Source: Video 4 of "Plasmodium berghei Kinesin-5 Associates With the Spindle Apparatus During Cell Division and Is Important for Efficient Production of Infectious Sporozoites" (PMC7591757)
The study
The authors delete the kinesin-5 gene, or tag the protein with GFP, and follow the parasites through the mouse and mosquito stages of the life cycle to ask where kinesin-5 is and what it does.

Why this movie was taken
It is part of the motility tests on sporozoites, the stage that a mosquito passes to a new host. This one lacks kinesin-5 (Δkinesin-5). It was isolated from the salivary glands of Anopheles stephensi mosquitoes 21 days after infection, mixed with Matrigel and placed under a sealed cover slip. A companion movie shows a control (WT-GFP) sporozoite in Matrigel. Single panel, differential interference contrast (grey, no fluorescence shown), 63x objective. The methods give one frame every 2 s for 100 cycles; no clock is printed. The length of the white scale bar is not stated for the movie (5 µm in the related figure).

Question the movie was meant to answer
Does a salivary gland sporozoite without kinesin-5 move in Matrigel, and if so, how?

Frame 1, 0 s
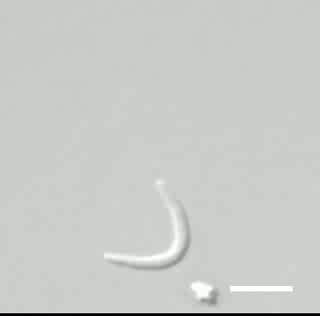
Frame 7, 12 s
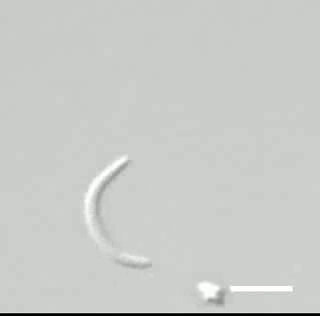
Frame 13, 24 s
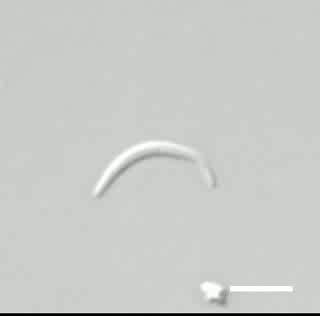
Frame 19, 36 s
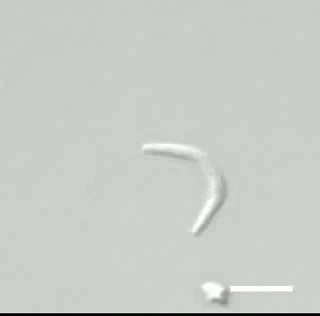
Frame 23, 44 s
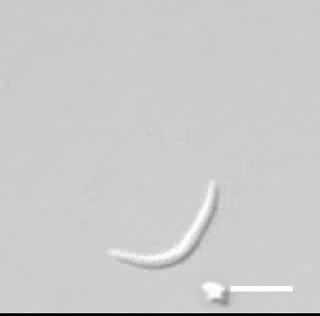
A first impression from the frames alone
Sporozoite re-enters its own earlier track, runs faster along it, then slows where it leaves it. Frames: the body at 48 s nearly superimposes on its place at 10 s (to within roughly 1 µm after allowing for slight stage drift), and the lower arcs at 0 and 44 s also match. Its first pass went at about 0.5 to 1.2 µm/s, the second peaked at about 1.8 µm/s (if the bar is 5 µm). At 50 s the front deviates outward from the old course, and both ends fall to about 0.4 to 0.5 µm/s. Inference: the first pass may have opened a tunnel of low resistance or left a trail of shed adhesin that eases the second pass. Shedding of surface protein trails by gliding sporozoites is established; faster travel along a self-made path in a gel is not explained by the background. One revisit could be coincidence, and the acceleration began before the overlap was complete.

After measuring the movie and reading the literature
Malaria parasite retraces its own path faster
In gel, one mutant and one control malaria sporozoite each retraced an earlier path closely and went faster there for all or part of the way, but two single events cannot tell easing of the path from the parasites' ordinary speed changes.

No test here identified a cause. What stands is an observation in two cells: a malaria sporozoite without kinesin-5 and a control each closely retraced their own path in Matrigel once, and each was faster there for all or part of the way.

In the mutant I drew the body midline in frames 1-31 and removed a 1 µm field drift using fixed debris. In frames 23-28 the body lies a median 0.14-0.24 µm from its older midlines. The first pass ran at about 0.55-1.2 µm/s; the return reached 1.89 µm/s, then fell to 0.45. Compared place by place, 3 of 6 steps were faster, two slower, one equal. In the control, 4 of 4 steps were faster, 1.9-2.4 against 1.3-1.5 µm/s.

Much speaks against an eased path. In the mutant the acceleration began before the front rejoined the old track, speed collapsed with 86% of the body still on it, and the fastest step, 2.2 µm/s, was on fresh ground. Two later partial revisits gave no consistent gain. The overlap-speed link does not beat autocorrelation in the mutant (p 0.12-0.33); in the control it does, at the smallest p the test allows, about 0.03. Overlap of the front quarter alone, where tip resistance should act, is unrelated to speed in both. On glass, laps superimpose nearly as closely without a tunnel; one cell shows a weak link between overlap and speed, the other none.

The likeliest account is ordinary slow-fast gliding that coincided with the retrace. Three rises and falls, about 16 s apart, begin on the mutant's first pass. By eye, speed is lowest when a fixed bend lies at mid-body and rises as the rear slips past. Toxoplasma in gel speeds up once a constriction passes mid-cell, and sporozoites on glass build adhesions slowly and then move fast. But the autocorrelation peak is weak in the mutant and absent in the control, bends and adhesions were not measured, and this account does not predict the control's gain.

The source paper reports indistinguishable motility; Figure 1 shows no Matrigel track or speed. The nearest paper opened, on Toxoplasma, shows oscillating speed and trails in gel but, in the passages read, no path re-use. What is left as new is two single cases.

The decisive test is many sporozoites tracked in 3D with a recorded clock, comparing revisited and fresh path at matched curvature, with beads or trail stain. A second parasite crossing an old path would separate gel memory from the cell's own rhythm.

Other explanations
1. Path facilitation (loosened gel or shed trail), alone or added, about 25%. For: within frames 15-27, speeds clearly above 0.84 µm/s occur only at steps 21-24, around the time the front is on the old path; WT 2.14 µm/s on-path (6 steps) vs 1.29 off-path (13 steps), rho 0.43-0.58, circular-shift p about 0.03, the smallest value the shifts allow, over nine lag/threshold settings. Against: the three mutant points in the observation; front-quarter overlap, which tip resistance predicts should matter, is not related to speed in the WT either (rho 0.12-0.16, p 0.20-0.28); two later partial revisits in the mutant (up to about half of the body: frames 44-54, and 75-80) ran at 0.58-1.41 and 0.31-1.12 µm/s, so no consistent gain; WT also ran at 1.6-2.1 in frames 1-3 (history unknown) and 2.0-2.2 at steps 33-34 with about a third of the body on old path. Needed but not possible here: bead or trail imaging, depth, more cells.
2. Favoured geometry (flat, naturally curved stretches are fast and are repeated), about 10%. Glass laps superimpose with median offset 0.31-0.33 µm. Speed against curvature not tested.
3. Uneven frame intervals or other speed artefact, about 5%; no printed clock; smooth debris drift cannot exclude it.
4. Chance or unresolved, about 15%, including passes at different depths: both look equally sharp but DIC cannot exclude about 1 µm.
5. Kinesin-5 loss is not required, as one WT cell shows the same; an effect of the deletion cannot be assessed with one cell each.

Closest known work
Nearest: PMC9839348 (opened by keyword): Toxoplasma in Matrigel and fibrin; regular velocity oscillations, constrictions, faster once a constriction passes mid-cell, gel deformation, antibody trail left in Matrigel. Same: slow-fast movement through gel, trail left. Differs: other parasite; no path re-use in the passages read.
PMC12583564 (opened by keyword): P. berghei sporozoites; slow adhesion build-up then fast movement, TRAP trails, helices in Matrigel. Differs: speeds on glass, no revisits.
PMC8033522 (opened by keyword): sporozoites in polyacrylamide gel, slower with smaller pores. Differs: other gel, no path re-use in passages read.
PMC3116815 (opened by keyword): obstacle arrays and skin; nothing on self-paths in passages read. PMC4286792 (opened by keyword): ookinetes in 3D, no match.
Not opened, abstracts only: PMC3906025, PMC12884444.
Left as new: two single cases of a sporozoite in gel retracing its path closely with a speed gain over all or part of it. My searches, limited to open titles and abstracts, found no report of this; absence is not proven.

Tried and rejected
First drift estimate cut the debris and included the black border; redone. First midlines broke at faint segments; redone. Faint body segments as tunnel narrowing: rejected, faintness follows orientation to the DIC shear, also on glass (inference). Pooled offsets (0.06 µm) replaced by single-midline offsets. WT steps 28-31 excluded, midline jumps to a shadow. Mutant frames 54-62 excluded; frames 31-82 partly out of focus, weak support only. Video 3 has no debris and was not drift-corrected. Close retracing as proof of a tunnel: rejected, glass laps are nearly as close. Glass control: Video 1 rho 0.31, p 0.01 without correction for autocorrelation (4.31 on-path, 52 steps, vs 3.77 off-path, 10 steps); Video 2 rho -0.02 (3.36, 57 steps, vs 3.97, 2 steps), so glass neither clearly shows nor firmly excludes a trail effect. A regular 16 s cycle: not established.

